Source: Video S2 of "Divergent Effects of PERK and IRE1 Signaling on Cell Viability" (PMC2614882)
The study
PERK and IRE1 are two sensors of protein misfolding in the endoplasmic reticulum, normally switched on together by misfolded protein. The authors built isogenic human embryonic kidney (HEK293) lines in which either one can be switched on alone by a small molecule, without misfolding, and followed the cells.

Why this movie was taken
It is the PERK test. All cells stably express Fv2E-PERK, an artificial PERK that is activated when the drug AP20187 dimerizes it. Left frame: mock solvent (dimethylformamide). Right frame: AP20187 (2 nM). The two frames are separate fields of cells. Live phase-contrast imaging, 10x objective, no fluorescent marker. Cells were plated at 75,000 per ml and imaged every 5 min for 48 h after drug or solvent was added; the file seems to hold about 288 distinct images, so about 10 min between them (inferred). Printed clock: 0 to 2880 min. No scale bar in the frames.

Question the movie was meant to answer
Does switching on PERK alone for 48 h change cell number, shape or attachment compared with mock-treated cells, and if so how and when?

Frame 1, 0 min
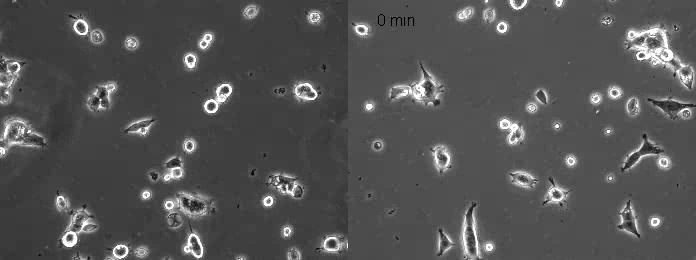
These human kidney cells carry a PERK that can be switched on without stress in the endoplasmic reticulum (ER). Normally, misfolded protein in the ER lumen makes PERK molecules cluster and phosphorylate one another. Active PERK then phosphorylates eIF2α, which slows most protein synthesis while favouring a few mRNAs such as ATF4. That lightens the folding load, but prolonged signaling can halt proliferation or, partly through CHOP, promote death. Here AP20187 pairs the Fv2E-PERK molecules directly, so the treated cells test what the kinase does alone, without IRE1 being switched on alongside it.

At time zero both populations are sparse, with open substrate around single cells and small clusters, so crowding should not yet limit growth. The attached cells lie flat and phase-dark, and some extend pointed processes that grip the dish. Others are round and refractile; these could be incompletely spread, preparing to divide or dying, and one frame cannot separate them. The smallest bright bodies are probably dead cells or fragments.

The drug cannot yet have changed cell shape, so the larger share of elongated, well-spread cells in the AP20187 field is a starting difference. Each field is therefore best judged against its own beginning.

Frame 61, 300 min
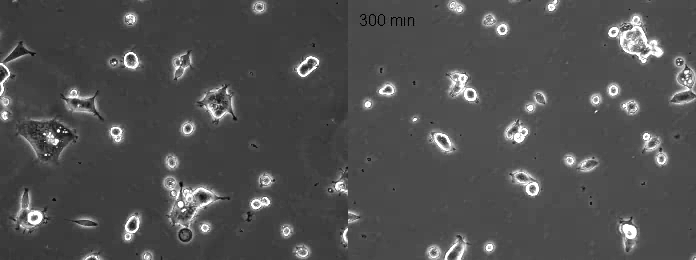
The PERK-activated cells are drawing in their processes while mock cells hold their spread, so the two populations begin to part within five hours. Both cover about 13% of the dish at time zero; mock still does at 300 min, whereas the treated share falls to about 10%. In mock, one cell or tight group beside the left edge flattens into a broad, phase-dark sheet by about 200 min, and others become angular with pointed attachments, while some shorten. With AP20187, branched and elongated cells persist to roughly 100-150 min, then many become short ovals, and the large cluster pulls into a compact, refractile mass.

In another human epithelial line, 2 nM AP20187 raises eIF2α phosphorylation through Fv2E-PERK within 0.5-1 h (PMC1910610), so short-lived proteins needed for adhesion or protrusion may be running down here; that is a guess, as phase contrast shows neither translation nor adhesion proteins. The treated cells began more elongated, and normal cycles of extension and retraction could explain part of so small a drop. Neither population clearly grows or shrinks in number yet, and rounding alone does not show death.

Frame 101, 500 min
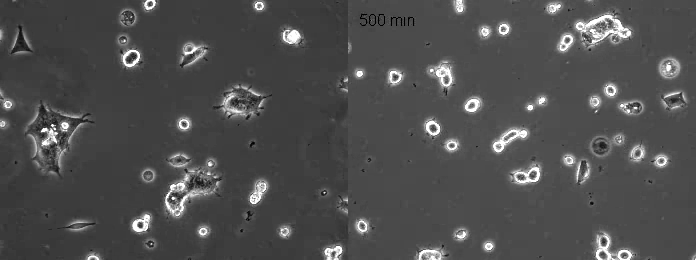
The PERK-activated cells remain mostly compact, but they have not lost the machinery for spreading. A cell toward the right rounds up by 335 min and puts out short processes again by 500, another flattens into a triangle and then a spindle, and the right-edge spindle shortens near 410 but ends four-cornered. On the other side, an elongated body pinches at 385 min and parts into one large round cell and one small, flatter cell, joined until about 480; it never rounded first and the parts are unequal, so two attached cells separating fits better than division. Mock cells also cycle: the lower cluster stretches out until about 435 min, then contracts, while an angular cell meets the broad sheet, rounds up and apparently merges into it. At 500 min the two populations cover similar areas, about 12% in mock and 11% with AP20187, so the early retraction has not yet become a lasting difference.

Some treated cells are probably dying. One round cell breaks into vesicles and swells, another becomes a large granular sphere, and a pale, swollen cell drifts through. Mock also has pale spheres, so this could be background loss after plating. Neither population has clearly grown, which is unsurprising within roughly eight hours.

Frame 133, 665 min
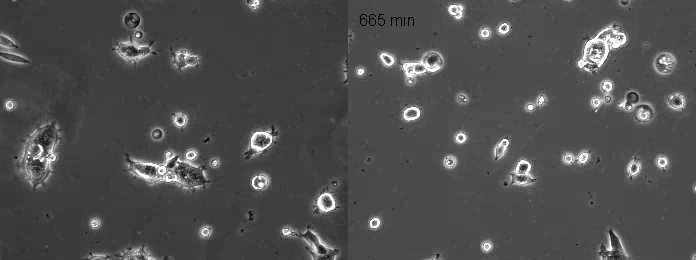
Spreading remains reversible in both populations, but mock cells reach larger, flatter states, while PERK-activated cells mostly make short processes around small bodies. Even the broad mock sheet narrows by about 560 min and ends as a compact, fringed island, so size at one moment is a poor readout. The mock cluster beneath it stretches into two linked lobes. A neighbouring angular cell rounds up while keeping a few retraction fibres, perhaps ahead of mitosis, though no division follows yet.

Treated cells still adhere: the right-edge cell stretches into a long spindle by 560 min, retracts near 580, then re-spreads and shortens again by 665, and one member of a close pair spreads beneath its round partner. The large cluster, however, contracts into a smoother refractile mass. Near it, a granular cell becomes a phase-dark sphere by 580 min, and a swollen sphere appears at the left-hand group, both probably losing membrane integrity. Mock also keeps such spheres, and neither population shows clear net growth, so PERK-specific killing is unproven.

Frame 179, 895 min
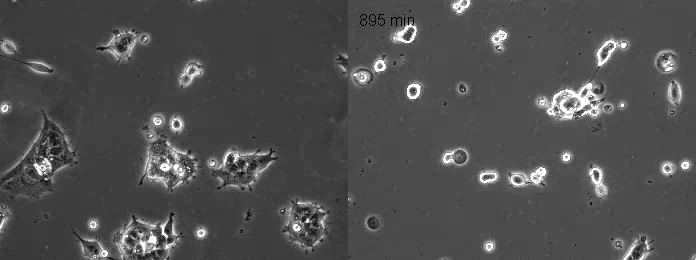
Mock cells now build flat, multicellular islands, while most PERK-activated cells stay small and compact. The broad mock sheet, narrowed at 665 min, spreads again. A round neighbour joins the cell with retraction fibres near 780 min, and together they flatten by 820 min; that cell had already re-flattened by 705 without visibly dividing, so its earlier rounding was probably a motility cycle. Lower down, however, a mock cell rounds at 700 min, shows a line across its middle near 720, becomes two equal lobes by 735 and lengthens again by 770 with two dark centres, which is probably a mitosis; it then joins an elongated cell in a similar island. Covered area reaches about 16% in mock against 10% in treated cells, mainly by spreading and coalescence, with division probably starting to contribute.

Treated cells still generate force and hold junctions: their large cluster extends a pointed process from about 670 min and stretches by 740, and part pulls away by 855 min, leaving a thin tether, while the main mass stays refractile. A right-edge cell also spreads into a spindle. PERK activity thus has not abolished motility, though it may limit sustained spreading, perhaps through reduced protein synthesis. A pale sphere balloons beside one small cell by 820 min, probably membrane failure; treated cell number shows no clear growth.

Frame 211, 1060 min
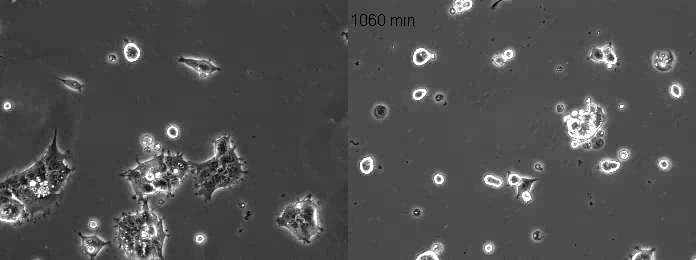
Mock cells are now knitting separate islands into one adherent network, while PERK-activated cells stay as small isolated units around a contracted cluster. In mock, the lower island extends upward and reaches the central island by about 1000-1030 min, and the right-hand island joins by 1060; cadherin junctions probably stabilise these contacts. Mock cells still cycle, since the upper cell rounds, spreads spikes and rounds again, so network growth does not require continuous spreading and does not demonstrate division.

With AP20187, the tether is gone by 920 min and the large cluster shortens, leaving several phase-dark, probably dead spheres beside it. By 1060 its smooth surface has become many refractile knobs, either cells rounding individually or blebbing that could precede death. PERK-activated cells nevertheless retain some adhesion: the cell that broke away ends as a partly spread pair, and another flattens into a triangle beneath round neighbours. The right-edge spindle rounds near 965 min, re-extends by 990 and is round again at 1060, so it is still cycling. Ghosts also drift, so their presence shows loss but not its rate.

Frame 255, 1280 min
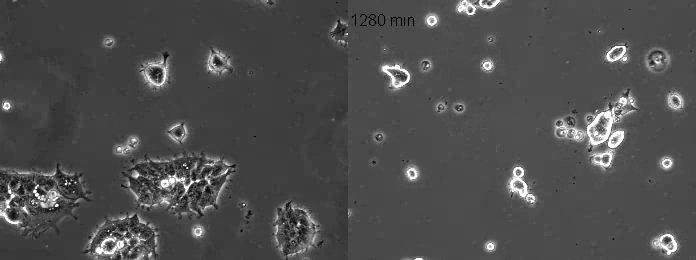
Mock cells divide as their islands consolidate, while PERK-activated cells repeatedly extend but do not build comparable flat sheets. At the upper edge of the right-hand mock island, one cell rounds by about 1155 min, becomes two equal bodies by 1205 and flattens back by 1255. Above the island, a long-rounded small cell cleaves near 1225, stays a tight pair to about 1245, and ends angular and attached. Rounding, equal cleavage and respreading mark both as probable mitoses, although phase contrast shows no chromosomes. Meanwhile the central and right-hand islands fuse by about 1135 min, stretch, then compact by 1280 into one flat, spiky-edged colony, probably as actomyosin tension redistributes across shared junctions. The lower island separates, so the "network" at 1060 was only partly stable.

With AP20187, the cluster's knobs give way to a smoother refractile mass, and one edge spreads into a flat, pointed extension that persists. This weakens the idea that the knobs heralded the whole cluster's death. The right-edge cell spreads as a spindle by 1095, then rounds by 1245. PERK signaling may therefore restrict sustained spreading or growth more than motility itself. Dead-looking spheres drift around the cluster, and treated colonies show no clear net growth.

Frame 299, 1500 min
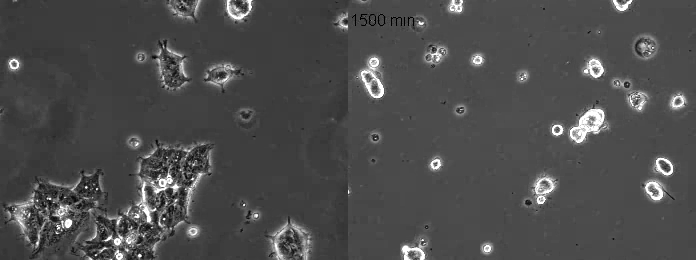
Mock cells keep enlarging their adherent colonies, while PERK-activated cells disperse and regroup without gaining spread area. In mock, the small angular body, probably the pair formed by the recent division, rounds against the central island by 1315 min and is absorbed by 1355. That island then elongates downward and joins the lower island by about 1465-1500, while the upper single cell flattens. At 25 h, roughly one typical HEK293 doubling, mock covers about 20% of the dish against 8% with AP20187. Division contributes to this gain, as the pairs near 1205-1225 min showed, but none is resolved here and mergers explain part of it.

With AP20187, the flat, pointed extension was less stable than I suggested: by 1315 it has separated from the cluster as a small, granular, still-attached body. A lower neighbour also migrates away, while an adjacent oval joins the refractile mass. Junctions and motility therefore persist. The dead-looking spheres drift off together, so their departure is not fresh killing. The treated population looks mainly growth- and spreading-limited, consistent with sustained translational restraint, although slow death balancing division remains possible.

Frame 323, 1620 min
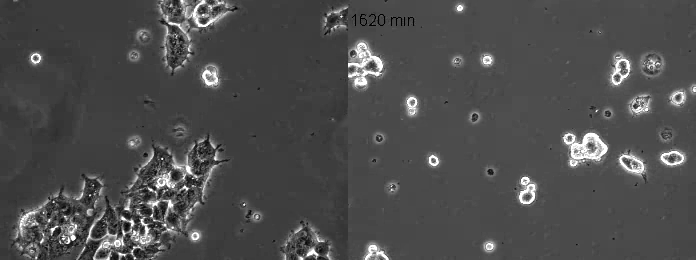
Mock cells are becoming a packed epithelial-like colony, while PERK-activated cells stay in contact with the dish and each other without building one. The mock junction formed near 1500 min holds throughout, unlike the earlier network. Many small cell outlines emerge inside the colony by 1600-1620, which fits continued division, although contraction also makes borders more visible and no single division is resolved here. A round mass near the top becomes lobed by 1540, then flattens with spikes and meets the upper single cell by 1620.

With AP20187, the refractile cluster gathers small round cells along one edge but does not flatten. The right-hand ovals touch by 1560, swivel while joined and part by 1620; a nearby granular cell stays anchored by pointed corners. Adhesion and motility thus survive prolonged PERK activation, so the deficit probably lies in growth and sustained spreading. The group at the left edge enlarges partly as cells enter the field, so it is not evidence of proliferation.

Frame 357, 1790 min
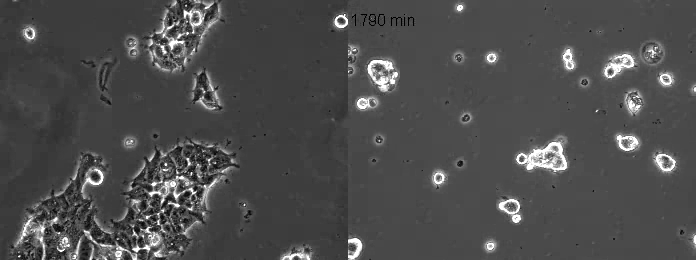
Mock cells now pack into dense colonies, while PERK-activated cells keep remodelling small refractile groups without building sheets. In mock, the central colony broadens with many small outlines, as continued division would produce, though mergers still contribute. The lobed round body below the top colony attaches as a spindle by about 1705 min and ends as a spiky, flat group. The left and central colonies pull apart along their upper border, so the junction I described as holding is only partly stable. A flat cell there rounds between 1760 and 1790 min, and another inside the top colony is round by 1765, perhaps for mitosis or simply by retraction.

With AP20187, the granular cell spreads, touches the neighbouring oval near 1675 and 1760 min, and separates each time. A long-rounded isolated cell briefly flattens near 1760 min, showing that it is alive. The left-edge cluster extends points, then compacts, while the large cluster becomes lobed. Clear net growth remains absent, favouring restrained growth and spreading over wholesale death; arrivals from outside the field limit counting.

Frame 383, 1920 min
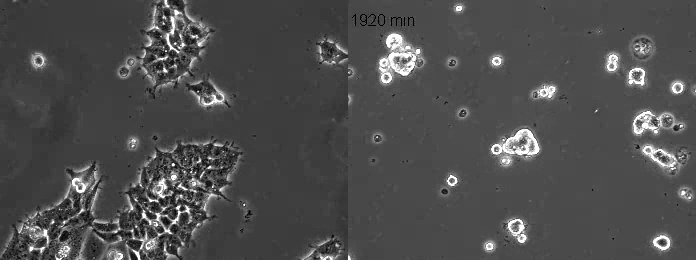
Mock cells now divide in several places. The cell that rounded beside the left colony by 1790 min stays round to 1900, then becomes two adjoining bodies by 1920, favouring mitosis over the simple retraction I allowed earlier. At the edge of the top colony, another cell rounds by 1835, forms a pair by 1875 and has flattened back by 1900, and in the small group below it a cell round by 1875 is two-lobed by 1915-1920. Phase contrast shows no chromosomes, so all remain probable, but proliferation clearly joins spreading and merging in explaining colony growth. A round mock cell at the right edge also spreads within about 45 min.

PERK-activated cells still gather without flattening. An oval resolves into two lobes, contacts the granular cell and is compacted with it into one refractile mass by 1900; the left cluster enlarges as a mass arrives from outside. An isolated cell spreads only briefly near 1810. One treated cell, round since at least 1810, becomes two equal, sharp-edged bodies between 1915 and 1920, just as dividing mock cells do, so PERK may slow division rather than abolish it, though blebbing or clumping could look similar.

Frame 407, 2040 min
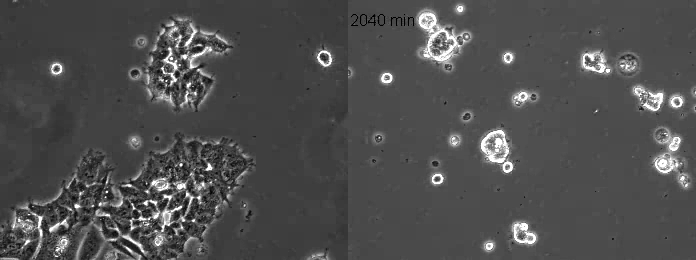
Mock cells keep proliferating and joining colonies, while PERK-activated cells turn contacts into compact aggregates. The mock pair beside the left colony flattens into its edge by 1940 min, as daughters do after mitosis, which supports the division call. The spiky group below the top colony makes contact by about 1960 and is absorbed by 2000, as that colony reshapes into a C. Single mock cells still cycle: the left one spreads at 1940 but is round at 2000 and 2040, and the right-edge cell rounds after 2000. Stable spreading thus seems to depend partly on neighbours.

With AP20187, the central two-lobed mass swivels and fuses into one smooth body by 2040, carrying an attached round cell while a pale one is left behind. Near the upper right, the two bodies formed at 1920 stay paired and similar in size for about an hour, which makes a true division under PERK more likely, since blebs usually retract sooner. They then join a larger neighbour near 1985-2000 min, and the group briefly extends arms before compacting. Cell-cell adhesion and contractility, probably actomyosin-driven, therefore outweigh spreading on the dish. The upper-left cluster has only short fringes, and clear net growth is still absent after 34 h.

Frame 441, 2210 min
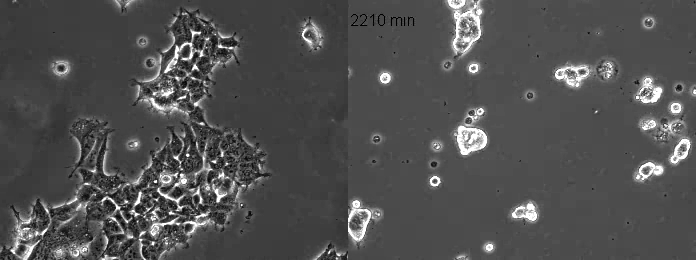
Mock colonies now bridge into a nearly continuous epithelial-like sheet, while PERK-activated cells stay in compact bodies that still fail to flatten. The top mock colony elongates downward, touches the central colony around 2155-2180 min and is joined by a cellular bridge at 2210; on the left, a flat lobe advances into open substrate. Several refractile cells in the top colony's lower part reflatten by 2210, possibly after mitosis, though no division is resolved. The two isolated mock cells spread and round again within 30-60 min, supporting the idea that neighbours help stabilise spreading.

With AP20187, the round companion of the central aggregate comes away after about 2105 min and drifts out of the field by 2155, so it was barely anchored, while the aggregate repeatedly changes outline without spreading. The upper cluster draws into a taper with a fine attachment, so anchoring and contractility persist at 37 h. Dark, probably dead bodies drift toward the aggregate, and another mass enters at the left edge; neither shows new death or growth. Sustained restraint with some detachment remains likelier than wholesale killing.

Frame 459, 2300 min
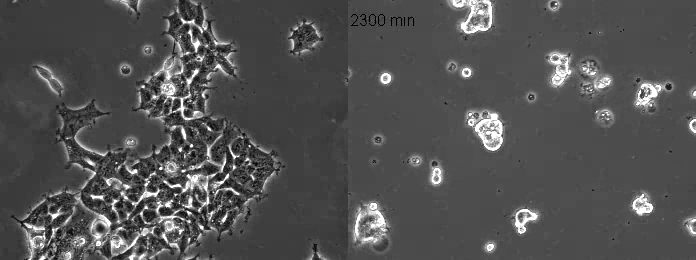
Mock cells consolidate their sheet and divide even in isolation, while PERK-activated cells remain contracted. The narrow bridge between the top and central mock colonies widens into a broad cellular junction by 2300 min, and the left flat lobe reshapes into a spiky extension on a narrow neck. The isolated left mock cell, a sphere until 2245, becomes two equal bodies at 2250; the pair tumbles, looking single when end-on near 2270, then lengthens as two bodies joined end to end, so mitosis followed by daughter spreading is likely. At the edge of the top colony another cell rounds by 2265, becomes a pair at 2280 and begins to flatten by 2290. The isolated body on the right is rounded at 2235, then spreads and shows an internal border by 2280, so it is probably two or more cells supporting each other.

With AP20187, a round cell left of the lower-central aggregate elongates at 2285 and is two-lobed at 2300. This could be a rare, slow-cycle division, but the lobes are unequal, and blebbing or contact could look alike. Aggregates swivel and change outline without flattening, so contractility survives. Granular, probably dead spheres drift together, which shows no new killing. Limited growth and spreading still fits best at 38 h.

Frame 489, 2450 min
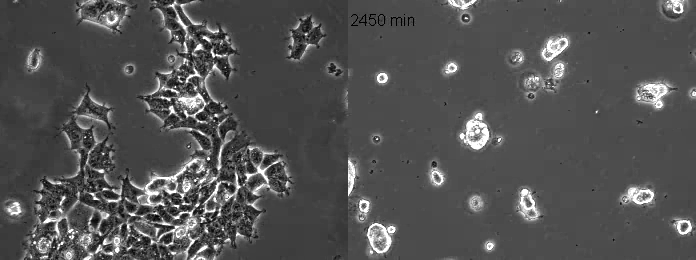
Mock cells are stretching their sheet as they remodel it, while PERK-activated cells reshape without lasting spreading or clear increase. The broad top-central junction thins to a strand of cells, the left extension becomes a branched arm on a narrow neck, and gaps open between cells on the right, probably from actomyosin tension. The isolated body at the right now has several lobes and internal borders, so it is a small colony. The left isolated daughters stay joined as a spindle or dumbbell to about 2425 min, then share one outline and shorten to an oval; they may have re-fused after incomplete separation, leaving a binucleate cell, or simply overlap.

With AP20187, the upper group extends a rod-like arm, resolves into three touching bodies at 2425 and packs together again. The two-lobed cell at 2300 becomes three-knobbed by 2320, then a single oval by 2350, favouring blebbing, contact or a failed cleavage over completed division. A round cell beside a pale sphere seems to drift leftward across the field after 2325, suggesting some are detached. Small bodies leave the central aggregate while its core persists, so loss is limited.

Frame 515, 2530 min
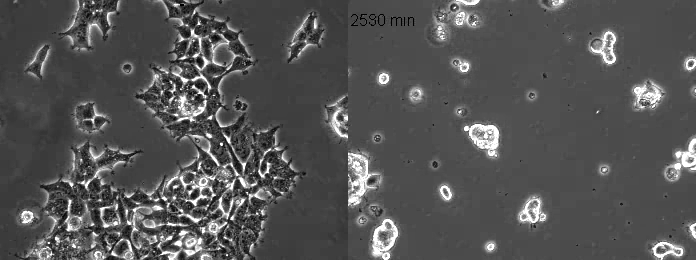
Mock cells now give the clearest evidence of proliferation so far. The triangular cell at the tip of the left arm separates by 2470 min, is a large sphere from 2495 to 2545, becomes three-lobed by 2555, draws together briefly at 2565 and by 2580 (printed clock) has flattened into three cells with internal borders. Rounding for about an hour and then cleaving and respreading strongly suggests mitosis, and three bodies point to a tripolar division, which aneuploid lines such as HEK293 can undergo; the large parent may have been multinucleate. Near the arm's new tip another cell rounds by 2505, becomes lobed near 2535 and is flat by 2545, probably a second mitosis. Elsewhere the junction between the top and central colonies holds while a gap opens in the upper sheet.

PERK-activated cells show no comparable sequence. The right-hand group spreads to a triangle at 2515 and a spindle at 2535, then contracts by 2560; the upper trio branches and repacks. Granular, probably dead spheres drift away as a group, and the large left-edge mass enters from outside. Active contractility without lasting spreading or clear increase still favours restrained growth, with some loss.

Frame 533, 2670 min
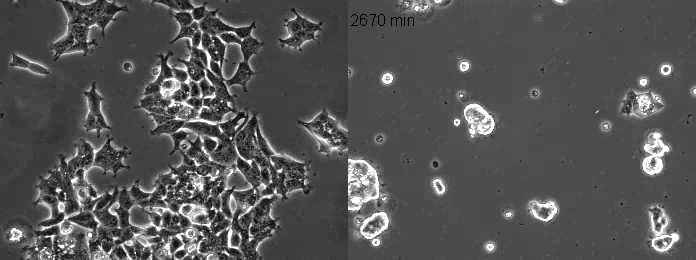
Mock cells stay flat and keep rearranging their junctions, while one group of PERK-activated cells shows that longer spreading is still possible. The probable daughters at the left touch the colony below by 2595 min, form a chain with it until about 2660, then part. Three flat cells with borders between them are still distinct at 2645, so the division appears to have produced three spread daughters. The right-edge mock colony also flattens, and the gap in the upper sheet widens as cells around it stretch.

With AP20187, the right-hand group flattens into a triangle by 2600 and, by 2670, has a phase-dark lobe with an internal border, probably a second cell spreading. It stays flat for over an hour, so my "no lasting spreading" was too absolute: prolonged PERK signaling makes spreading rare rather than impossible. Elsewhere, a triangular group contracts within minutes, and the upper trio drifts out, suggesting weak attachment. Dead-looking spheres leave too; the field empties partly by drift, so restrained growth with some detachment fits best.

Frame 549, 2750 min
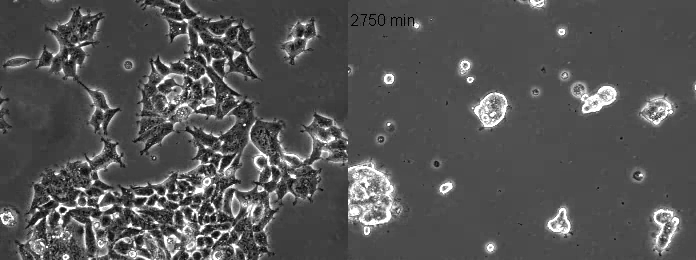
Mock cells keep linking and compacting their colonies, while PERK-activated cells hold on to one another better than to the dish. The three flat mock daughters at the left form a star by 2725 min, each still distinct, then bridge toward the upper-left colony and a spiky cell below. The upper-left spindle resolves into two bodies beside that colony, so the two daughters of its 2250 min cleavage may still be separate. The lower sheet packs into many small cells as an open bay widens above it, so tension and probable division act together.

With AP20187, the group I called durably spread contracts between 2705 and 2710 min, as a chain of round bodies touches it, and stays compact, so its spreading was only prolonged. The lower-right pair also rounds by 2695. That chain tumbles as a unit, reversing orientation within minutes; this suggests intact cell-cell attachment but little anchorage. The left-edge masses coalesce by 2750, a gain in aggregate size without evident division. Restrained growth with weak substrate adhesion still fits best.

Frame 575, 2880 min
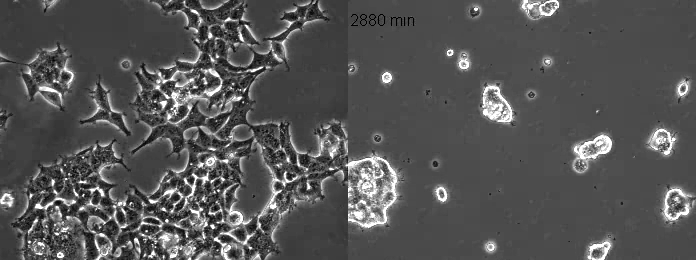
After 48 h, sustained PERK signaling has left these kidney cells in small, contracted aggregates on mostly bare substrate, while mock cells from a similarly sparse start form a broad sheet of tightly packed small cells. From about 13% each at time zero, covered area has reached about 56% in mock and only 10% with AP20187. In mock, the right-hand island stretches into a chain with two rounded cells by 2795 min, re-spreads, and joins the top colony by 2880. The three joined daughters at the left lose their bridges by 2770 and end as a three-armed body.

With AP20187, the lower-right group flattens, phase-dark, at 2860 but is compact by 2880, so cells remain alive and contractile. The tumbling chain holds its orientation from about 2815, so it has regained some anchorage.

Over the movie, failed net growth and poor sustained spreading, visible by about 15 h, fit prolonged translational restraint, with some death or detachment. Slow division balanced by death remains possible, since one treated cell probably divided at 1920 min; one field per condition, without drug-treated parental cells, cannot separate these or exclude drug effects independent of PERK.

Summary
AP20187 pairs Fv2E-PERK molecules without protein misfolding. Active PERK phosphorylates eIF2α, which in other work slows most translation and favours ATF4 and CHOP; none of these is visible here. Both populations started sparse, each covering about 13% of the dish, with the treated cells more elongated. By 300 min many treated cells had drawn in their processes (about 10% covered), though both populations kept extending and retracting. By 895 min mock cells were building flat islands, which merged, separated and re-merged. Mock cells also divided: rounding, cleavage into paired bodies and respreading is probable once at 700-770 min, clear twice at 1155-1255 and repeated at 1790-1940, 2245-2300 and 2495-2580. By 1620-1790 min there were dense colonies of small cells, and by 2880 min a broad, gapped sheet covering about 56%.

PERK-activated cells stayed in small refractile bodies that fused, swivelled and sometimes split, covering 8-11% from about 400 min to the end. Some probably died, as pale, swollen or dark spheres suggest, but mock had such spheres too, and others came loose and drifted away. The survivors remained contractile and spread briefly, one group from about 2600 to 2705 min. One treated cell probably divided at 1920 min. Restrained growth and weak spreading, with some loss, fits best.

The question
Partly. The difference is clear; its cause is not. Mock cells increase greatly, with covered area rising about fourfold by 2880 min. AP20187-treated cells show no clear net growth, and separate bodies become fewer through merging, drift and probably death. Shape and attachment diverge by 895-1060 min: mock cells flatten into islands, while treated cells become compact and hold the dish over small areas. The early retraction by 300 min is suggestive only. In the study's companion movies, tunicamycin-treated cells also become compact and fail to cover the dish, whereas cells with IRE1 switched on fill it as mock cells do. In another human line, 2 nM AP20187 did not raise eIF2α phosphorylation without Fv2E-PERK, and activating PERK restricted growth and raised apoptosis in 3D culture (PMC1910610). Both fit a PERK effect, but this movie cannot separate slowed division from division balanced by death, count cells inside aggregates, or, without drug-treated parental cells and replicate fields, prove the cause.

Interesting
1. PERK-activated cells keep cell-cell contacts while spreading poorly on the dish (1900-2880 min). PERK may deplete integrins or matrix more than cadherins, or poorly anchored cells may simply clump. The pattern is fairly certain, the mechanism a guess. Test by measuring surface integrin and E- or N-cadherin, and by plating on fibronectin.

2. Some treated cells still flatten after 40 h, then contract (about 2600-2705 and 2860-2880 min). This could reflect uneven transgene expression, eIF2α dephosphorylation through GADD34, or falling drug activity. The behaviour is clear, but cases are few. Test with a live ATF4 reporter, fresh AP20187, and drug washout.

3. One large mock cell stays round from 2495 to 2545 min, becomes three-lobed at 2555 and re-spreads as three joined cells that stay distinct beyond 2725, probably a tripolar division. Confidence is moderate; a multinucleate parent could look alike. Test with H2B and tubulin or centrosome reporters, comparing its frequency with and without drug.

